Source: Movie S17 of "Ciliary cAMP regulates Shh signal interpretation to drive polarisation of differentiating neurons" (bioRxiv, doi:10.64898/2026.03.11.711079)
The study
The authors film newborn neurons in living slices of chick embryo spinal cord and test how signalling through the primary cilium relates to filamentous actin and the axon.

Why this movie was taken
It is a control for chromophore-assisted light inactivation (CALI), in which strong green light makes SuperNova release reactive oxygen species locally to disrupt the cilium. This differentiating neuron, at the axon-extension stage, carries the constructs but was not given green-light irradiation. Neurogenin-2 was co-electroporated to promote differentiation. Magenta: Arl13b-SuperNova, targeted to the primary cilium. Green: F-Tractin-GFP, labelling filamentous actin. The opening frame shows both channels with a boxed region enlarged in an inset; a magenta arrowhead there points to a magenta spot. The last frame shows only F-Tractin-GFP in an intensity colour map (presumably blue low, red high). Widefield z-stacks every 5 min; the printed clock (apparently h:min) reads 4:10 in the last frame. No scale bar is visible in the two frames checked.

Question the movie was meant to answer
Without green-light irradiation, what do the actin signal and the axon do over time?

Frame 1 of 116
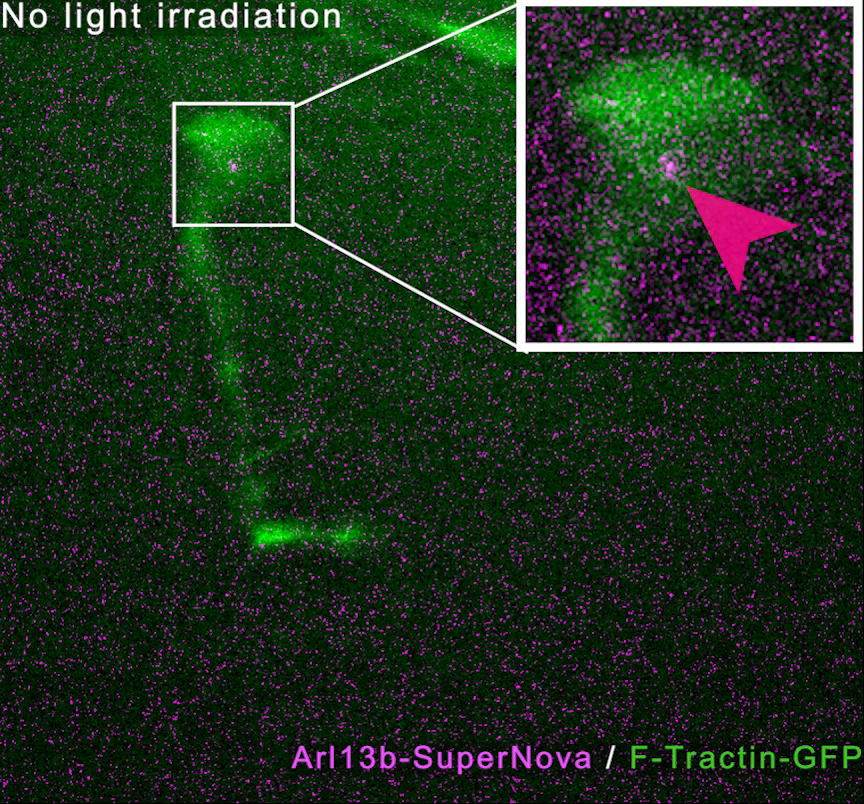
This is a newborn spinal cord neuron extending an axon within living embryonic tissue. It was pushed toward differentiation by Neurogenin-2, which promotes cell-cycle exit and neuronal fate. Earlier work in chick cord showed that such neurons shed most of their ciliary membrane with the apical tip, then rebuild a primary cilium from a small retained Arl13b-positive remnant; it transmits non-canonical Sonic hedgehog signals as the axon forms (PMC7252506). Actin filaments drive the leading edge of the growth cone, while microtubules support the shaft behind it.

The neuron is already strongly polarised. F-Tractin-GFP marks actin in the cell body, most strongly on the side away from the axon, then more weakly along one long process. The signal rises again at the far end, where the process bends sharply into a short, actin-rich segment that is probably the growth cone and newest axon; a faint side projection just before the bend may be a filopodium or small branch. One Arl13b-SuperNova spot, barely above the noise, sits in the cell body toward the axon side, consistent with a single cilium.

Without green irradiation, SuperNova should release little reactive oxygen and leave the cilium intact. The control therefore asks how actin and axon behave when the cilium is undisturbed; one frame cannot show growth.

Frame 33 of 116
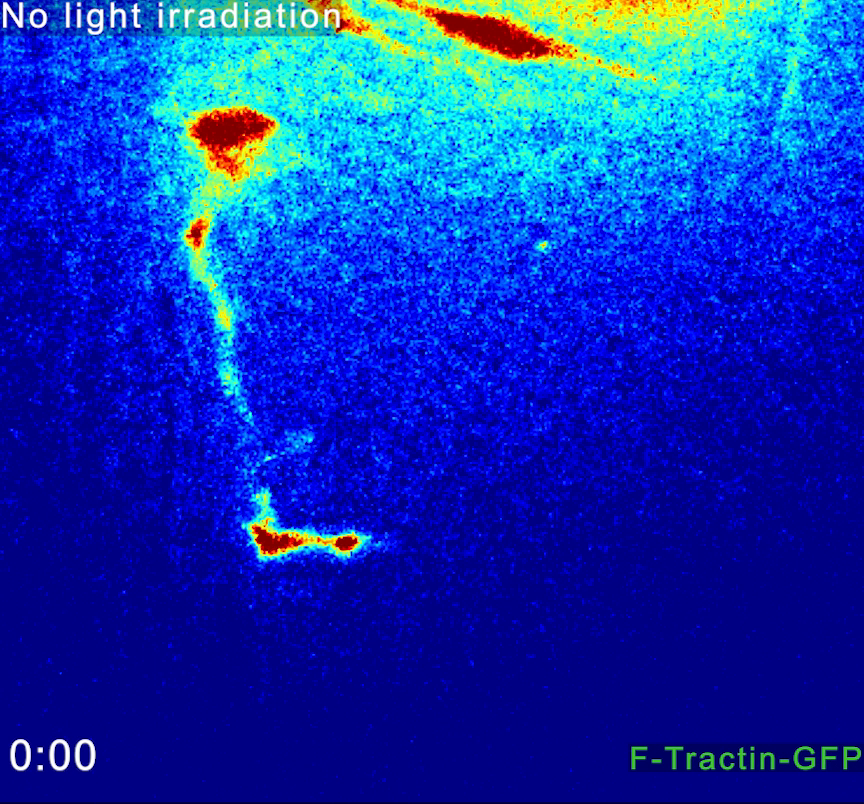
The neuron has not visibly grown: the opening view was a held still, and the clock now reads 0:00, so this is the baseline for the unirradiated control. The colour map changes the display rather than the amount of actin.

F-Tractin-GFP now shows actin filaments concentrated in separate pools: the cell body, a compact patch where the axon leaves it, weaker patches along the shaft, and two strong foci in the distal segment, one at the bend and one near its end. The terminal focus, with a faint extension beyond it, fits a growth cone with filopodia. The bend focus may be where the axon turned and still holds the substrate, or the rear of a long growth cone. The side projection persists.

The axon-base patch stands out more than in the still, perhaps through actin rearrangement, focus or contrast. In cultured neurons, actin waves travel from soma to growth cone; only later frames can show whether these patches move. Cilium persistence cannot be followed in this channel.

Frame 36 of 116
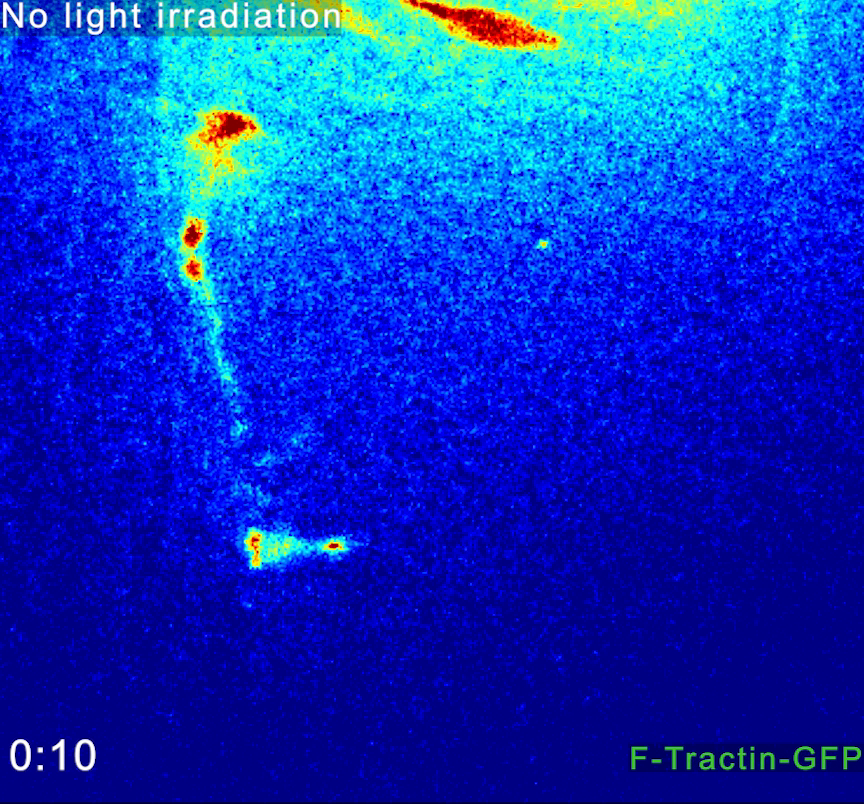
The neuron is rearranging its actin without extending the axon. The picture at 0:05 repeats the one at 0:00, so the change seen at 0:10 could have taken up to 10 min. A second compact F-Tractin-GFP focus has appeared just beyond the axon-base patch by 0:10. Both stay strong while the soma, distal segment and a neighbouring cell dim, so bleaching or a focus shift may explain the general loss, but not easily this local gain. The new focus could be filaments assembled in place, material split from the base patch, or the start of an actin wave; one step cannot give a direction.

In the distal segment, the solid bend focus has become a narrow bar along its rear edge, with weaker signal tapering toward a smaller terminal focus. This probably reflects filament turnover or a change in growth-cone shape. The tip lies slightly back, but the bend has shifted the same way, so the segment has hardly shortened and this is not clear retraction. Such remodelling within 10 min happens here without green irradiation.

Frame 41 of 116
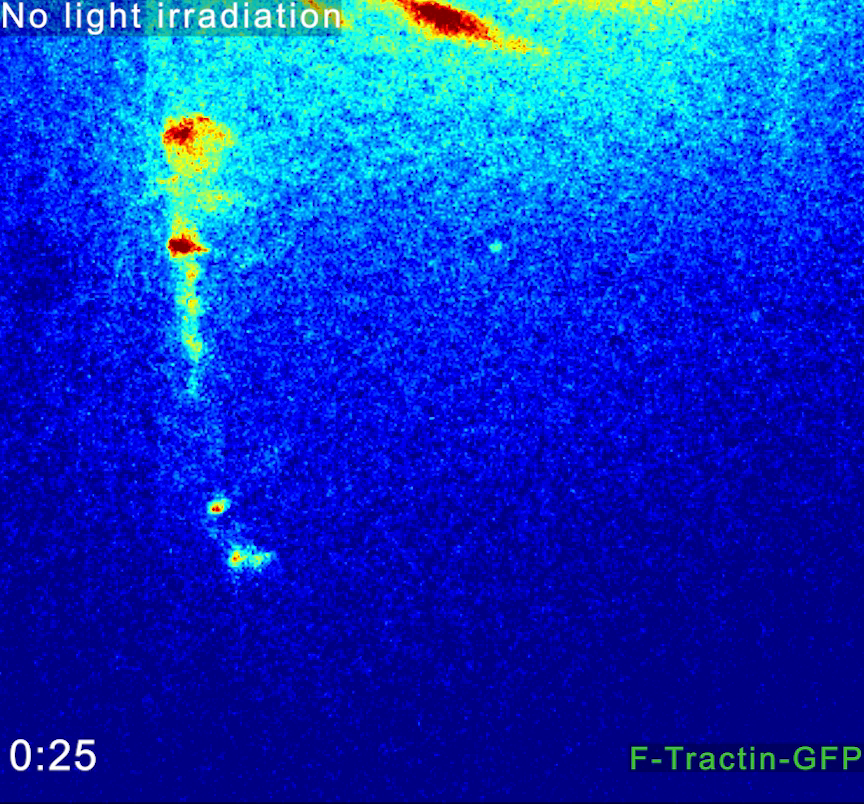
The neuron is now pulling back its distal segment while the rest of the axon holds its length. The segment beyond the bend shortens at each step, to less than half its 0:10 length, and its terminal F-Tractin-GFP focus draws in and fades. The bend stays about as far from the soma, and the drift of the surrounding tissue cannot explain the shortening. Probably the leading protrusion lost grip, so actin retrograde flow and myosin contraction outpaced assembly; tilting out of the focal plane is the main alternative.

Actin meanwhile builds up just behind the bend, first as a streak, then as a patch with short spikes at 0:20, then as a compact focus. The growth cone may be reorganising around this site, perhaps before choosing a new path.

At the axon base, the two foci have merged into one strong patch with a brief lateral point. This weakens the outgoing-wave idea, although new faint patches dot the shaft. Such retraction happens here without green irradiation.

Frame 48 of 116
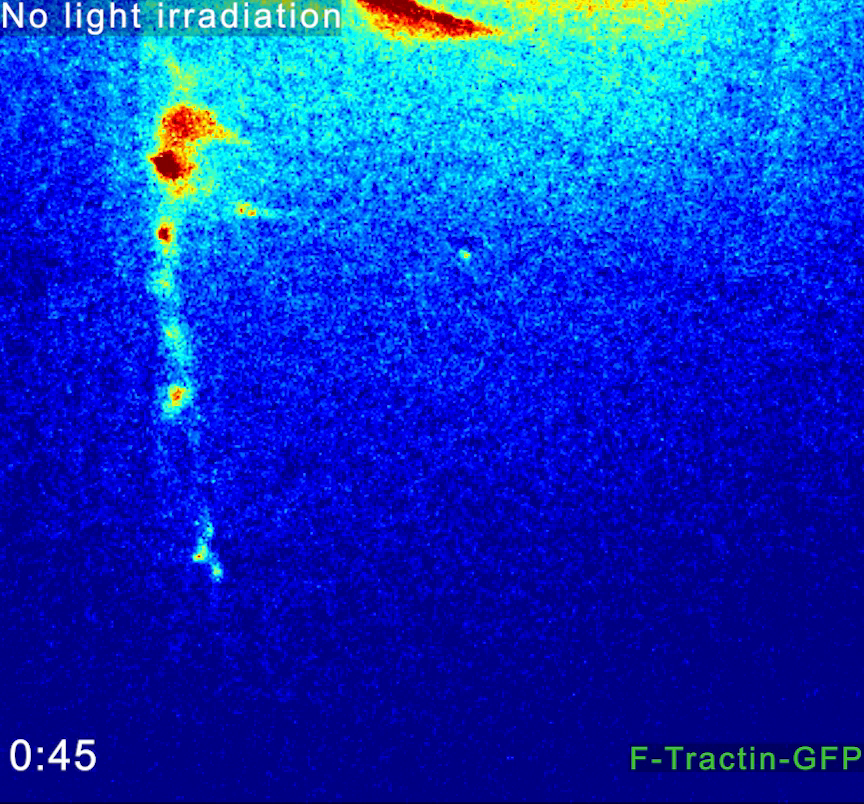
The neuron is redistributing actin from soma to tip while its axon makes little net progress. Its sideways distal segment collapses: the terminal F-Tractin-GFP rounds up at 0:30, then breaks into small foci, and by 0:45 a short, weak chain lies almost in line with the shaft. The tip keeps its distance from the soma, so the growth cone has probably withdrawn the failed branch and consolidated rather than retracting the axon, though focus may contribute to the dimming.

Within the soma, actin strengthens at 0:35 and shifts toward the axon side, forming foci toward the axon base at 0:40 and one large focus at 0:45, while the base patch shrinks. Local assembly, cortical flow or soma contraction could explain this.

Mid-shaft, an actin patch at 0:30 fades, reappears at 0:40, then lies closer to the tip at 0:45. That revives the wave idea, but one clear step is not proof. Fine actin-rich processes also appear beside the soma; their cell of origin is unclear.

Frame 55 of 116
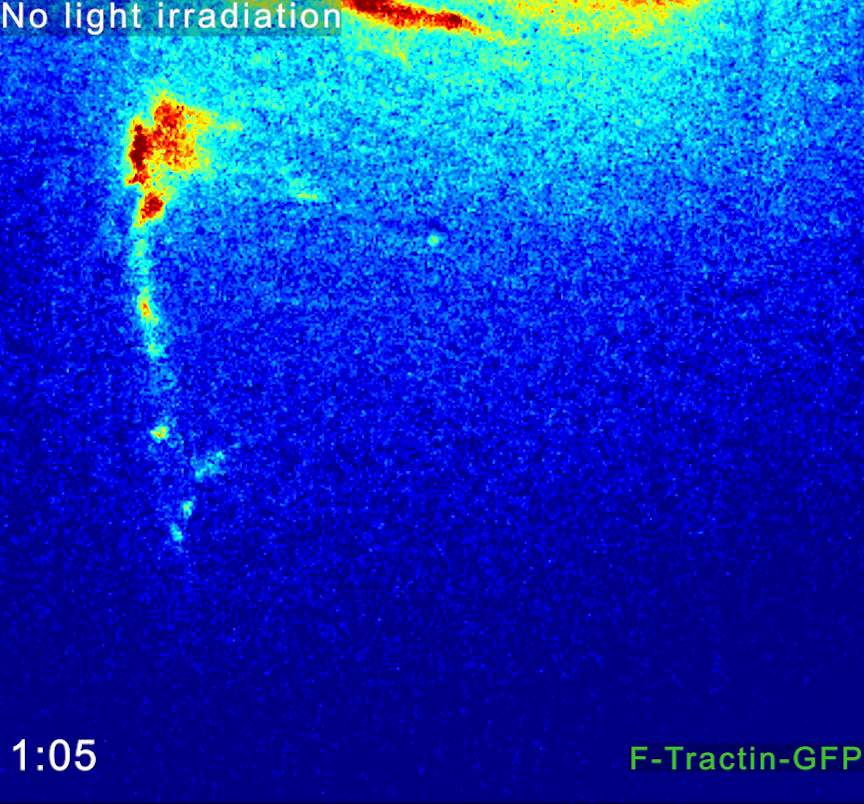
The neuron is probably sending actin outward in pulses, but these are not yet lengthening the axon. The mid-shaft F-Tractin-GFP patch weakens at 0:50 as small foci appear beyond it, and at 0:55 a bright focus sits just behind the tip. It persists at 1:00 and has dispersed by 1:05. This strengthens the wave idea, although filaments assembling and disassembling at separate sites could look the same at 5-min intervals.

A second pulse may follow: the large soma focus disperses at 0:55 as actin builds at the axon base, then a strong shaft focus forms at 1:00. That focus hardly moves by 1:05, while the soma rebuilds actin along one flank.

The tip stays thin and draws back slightly relative to the soma. In cultured hippocampal neurons the growth cone retracts toward an incoming wave through myosin II, and regains its size when the wave arrives (PMC5741660). The small retraction fits that pattern; the missing enlargement does not. Meanwhile a short side projection strengthens just behind the tip, so the growth cone may be trying another direction, without green irradiation.

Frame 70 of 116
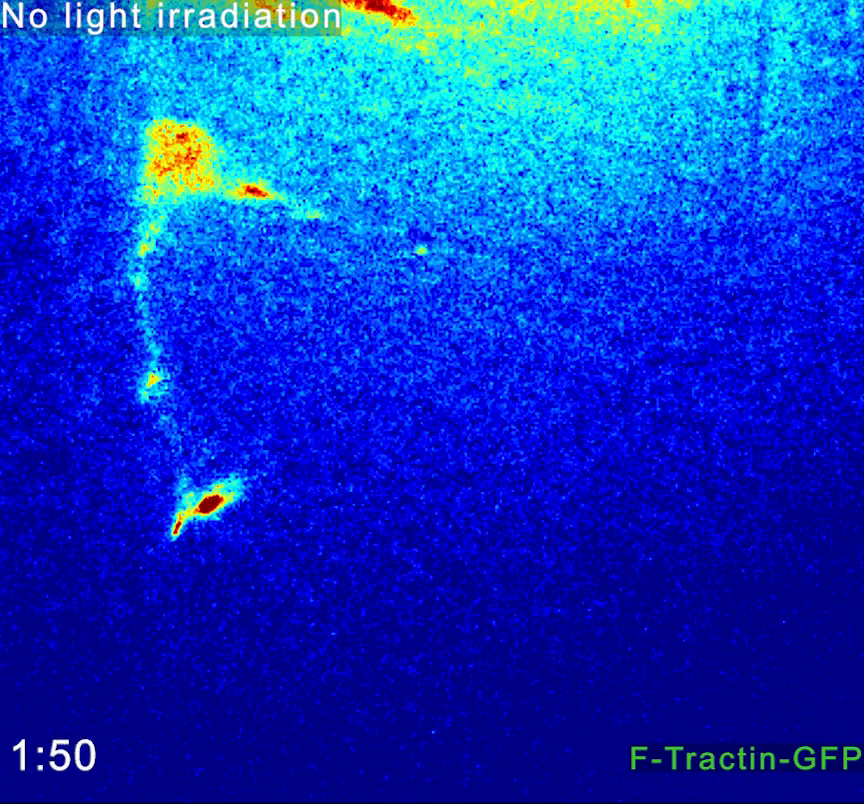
The neuron has rebuilt an actin-rich growth cone, but the axon gains no length; soma and tip end slightly closer together, as the soma shifts toward the tip and the tip draws back a little. The side projection lengthens at 1:10, and by 1:20 F-Tractin-GFP fills a curved, sideways structure joining it to the thin tip, so the growth cone probably spread along that projection.

Its actin then turns over quickly: it dims at 1:25, becomes a compact tip focus at 1:30, nearly disappears at 1:35, and returns as a strong bar with side projections at 1:40. Meanwhile, actin patches appear progressively farther along the shaft; one peaks behind the tip at 1:35 and disperses as the tip strengthens. This is better support for a wave feeding the growth cone, although local assembly probably contributes, especially at 1:20.

The compact foci at the soma edge and axon base, still strong at 1:15, are gone by 1:30. The soma then brightens again at 1:40 to 1:45, so only the compact base focus stays lost. By 1:50 actin concentrates in a process beside the soma, perhaps a second neurite, or another cell's process crossing it. The growth cone seems to be exploring rather than advancing, without green irradiation.

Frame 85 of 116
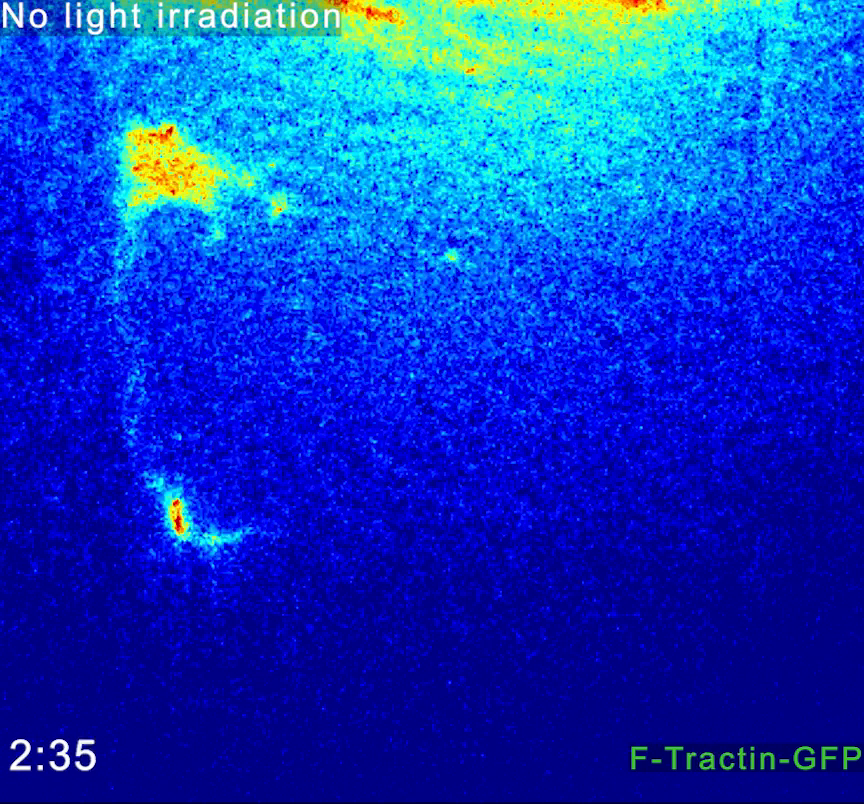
The neuron keeps its growth cone in cycles of spreading and collapse, still without clear axon lengthening. The mid-shaft F-Tractin-GFP patch lies closer to the tip at 2:00, as the growth cone becomes compact. By 2:05 the cone has sent out a thin lateral process with its own actin focus, probably a filopodium; it forms a sideways bar at 2:10 and 2:15, then compacts at 2:20.

Another pulse probably runs down the shaft meanwhile. Actin rises at the axon base around 2:05 to 2:10, and a mid-shaft focus forms at 2:10 that is as strong as the cone by 2:15. It has dispersed by 2:20, when a patch lies just behind the cone, and at 2:25 a chain of separate foci lines the distal axon. Yet the cone dims from 2:25 to 2:30, so arriving actin does not reliably enlarge it. By 2:35 its actin forms a bar nearly in line with the shaft, with a curved side projection, so assembly has probably shifted toward the axon's axis.

The soma now tapers continuously into the process beside it, which favours a second neurite from this neuron, and a short spike appears nearby. Shaft signal fades late, through turnover, bleaching or focus.

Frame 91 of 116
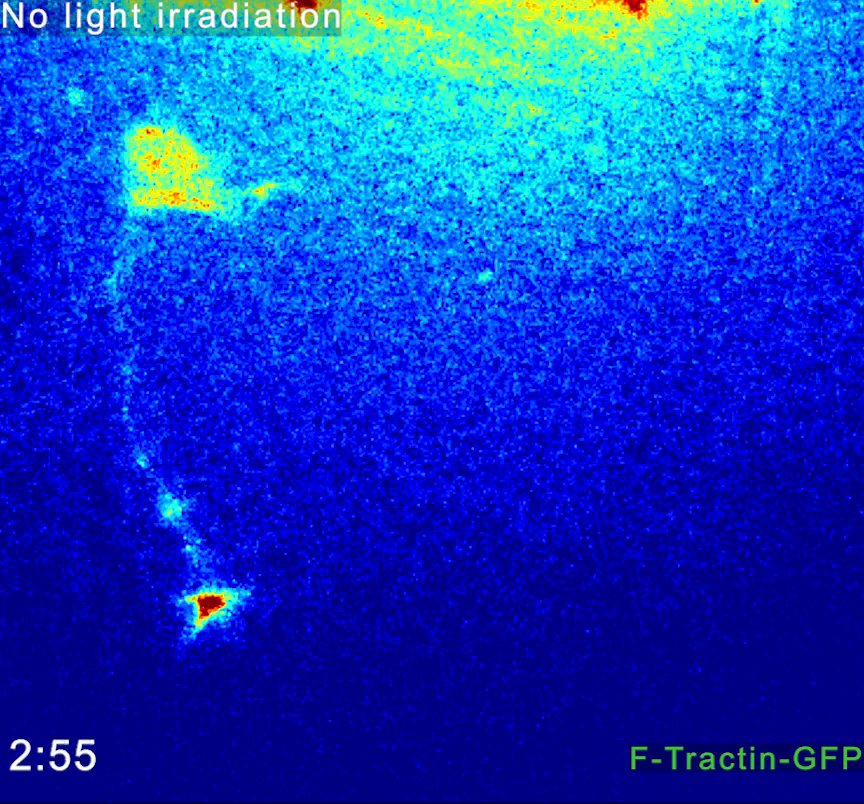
The neuron is now lengthening its axon, the first clear advance in this control. The growth cone sends an actin-rich protrusion forward at 2:40 while its main F-Tractin-GFP focus stays put. By 2:45 the focus has jumped ahead into a spread cone, and it keeps moving more slowly to 2:55; the soma hardly shifts, so this is not drift. The order suggests protrusion first, then adhesion and forward movement of the cone body, with microtubules probably entering behind.

Actin then becomes much stronger in the compact, pointed cone while the soma dims slightly, so general brightening is unlikely, though local focus may contribute. A weaker patch remains near the cone's former position as the cone moves away. It probably marks old growth cone being consolidated into shaft, rather than a wave moving outward, although a mid-shaft patch at 2:40 could have fed the cone.

The second neurite stays short and changes shape, so net growth is confined to the axon.

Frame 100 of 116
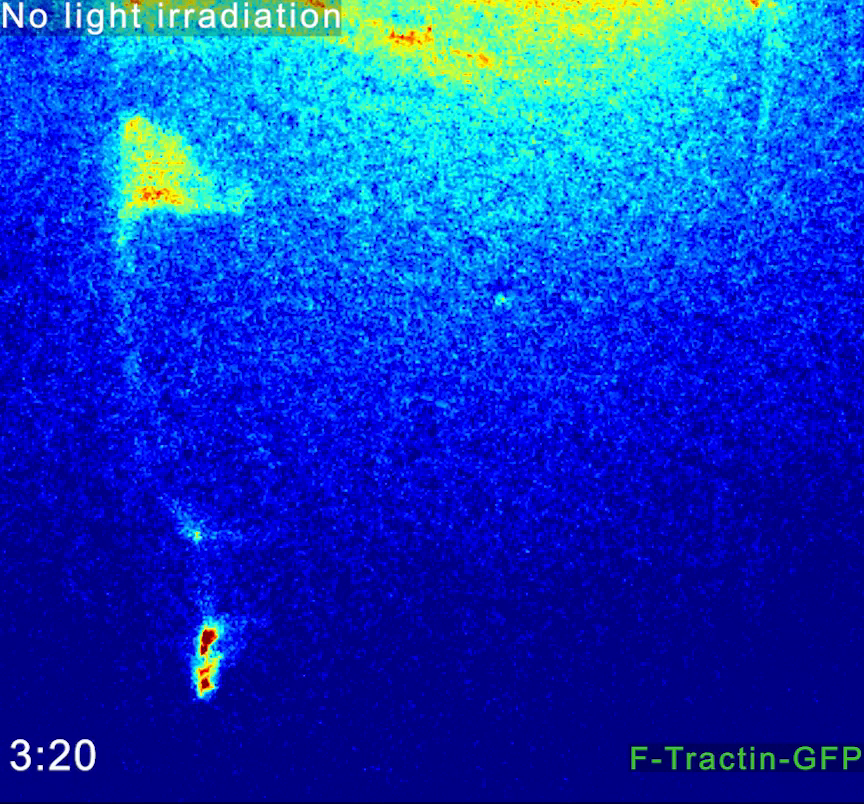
The axon is advancing again, by extending a thin process first and filling it with actin afterwards. At 3:00 the growth cone spreads to one side while a short point faces forward. It withdraws most of the side lobe by 3:05 and sends out a slender forward process, probably a filopodium, which lengthens by 3:10 while the main F-Tractin-GFP focus stays put. By 3:15 actin has built up inside that process, leaving a second focus at the old site, and by 3:20 the cone is a narrow column pointing along the axon. The soma hardly moves, so this is real growth. Probably the process gripped and the cone body flowed or reassembled into it.

The patch behind the cone flares at 3:10 and fades as the front fills, yet barely moves. Timing fits delivery to the cone, but position favours local assembly at older growth-cone territory. A faint side projection there at 3:20 may be a filopodium or early branch. The second neurite loses its tip focus and gains no length.

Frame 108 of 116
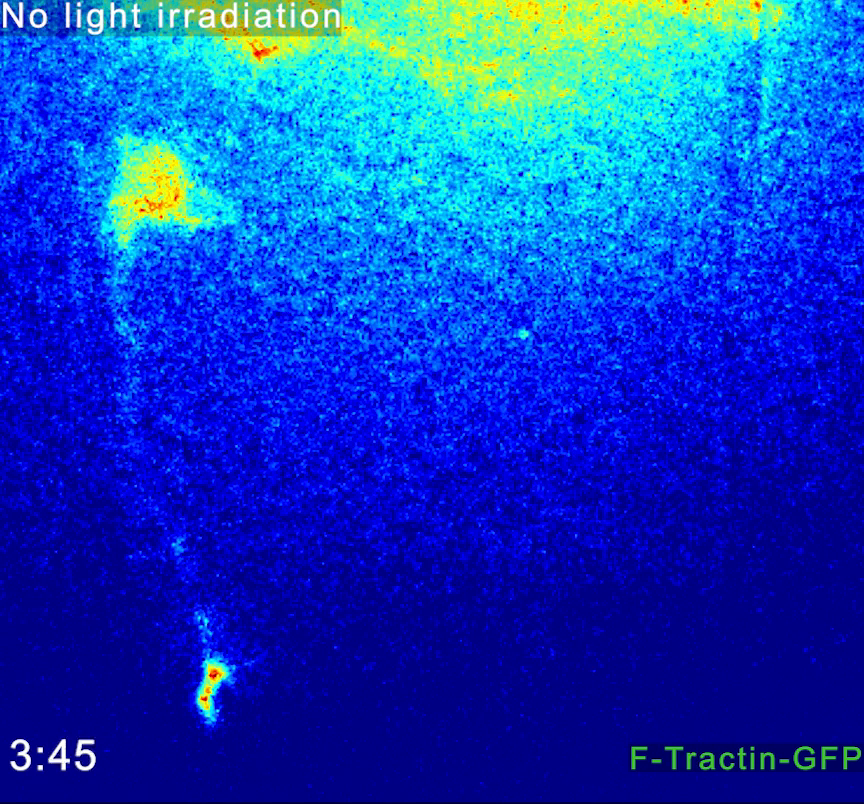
The growth cone is turning over its actin again, but the axon's advance has slowed. The tip has gained little beyond the drift it shares with the soma, so the faster growth of the previous hour has given way to near-pausing.

At 3:25 the cone loses most of its F-Tractin-GFP while a streak of actin fills the shaft just behind it; by 3:30 the streak is largely gone and the cone is strong again. This timing fits an actin wave reaching the cone. However, filaments flowing back from the cone and then reassembling at the front would look similar, and no forward surge follows.

The tail behind the cone thins by 3:35, probably as older cone becomes shaft. By 3:40 the cone divides into short lobes, then withdraws one by 3:45 and dims, as if testing directions. Meanwhile actin rises modestly at the axon base around 3:35 to 3:40, and the second neurite shortens, leaving the axon as the dominant process without green irradiation.

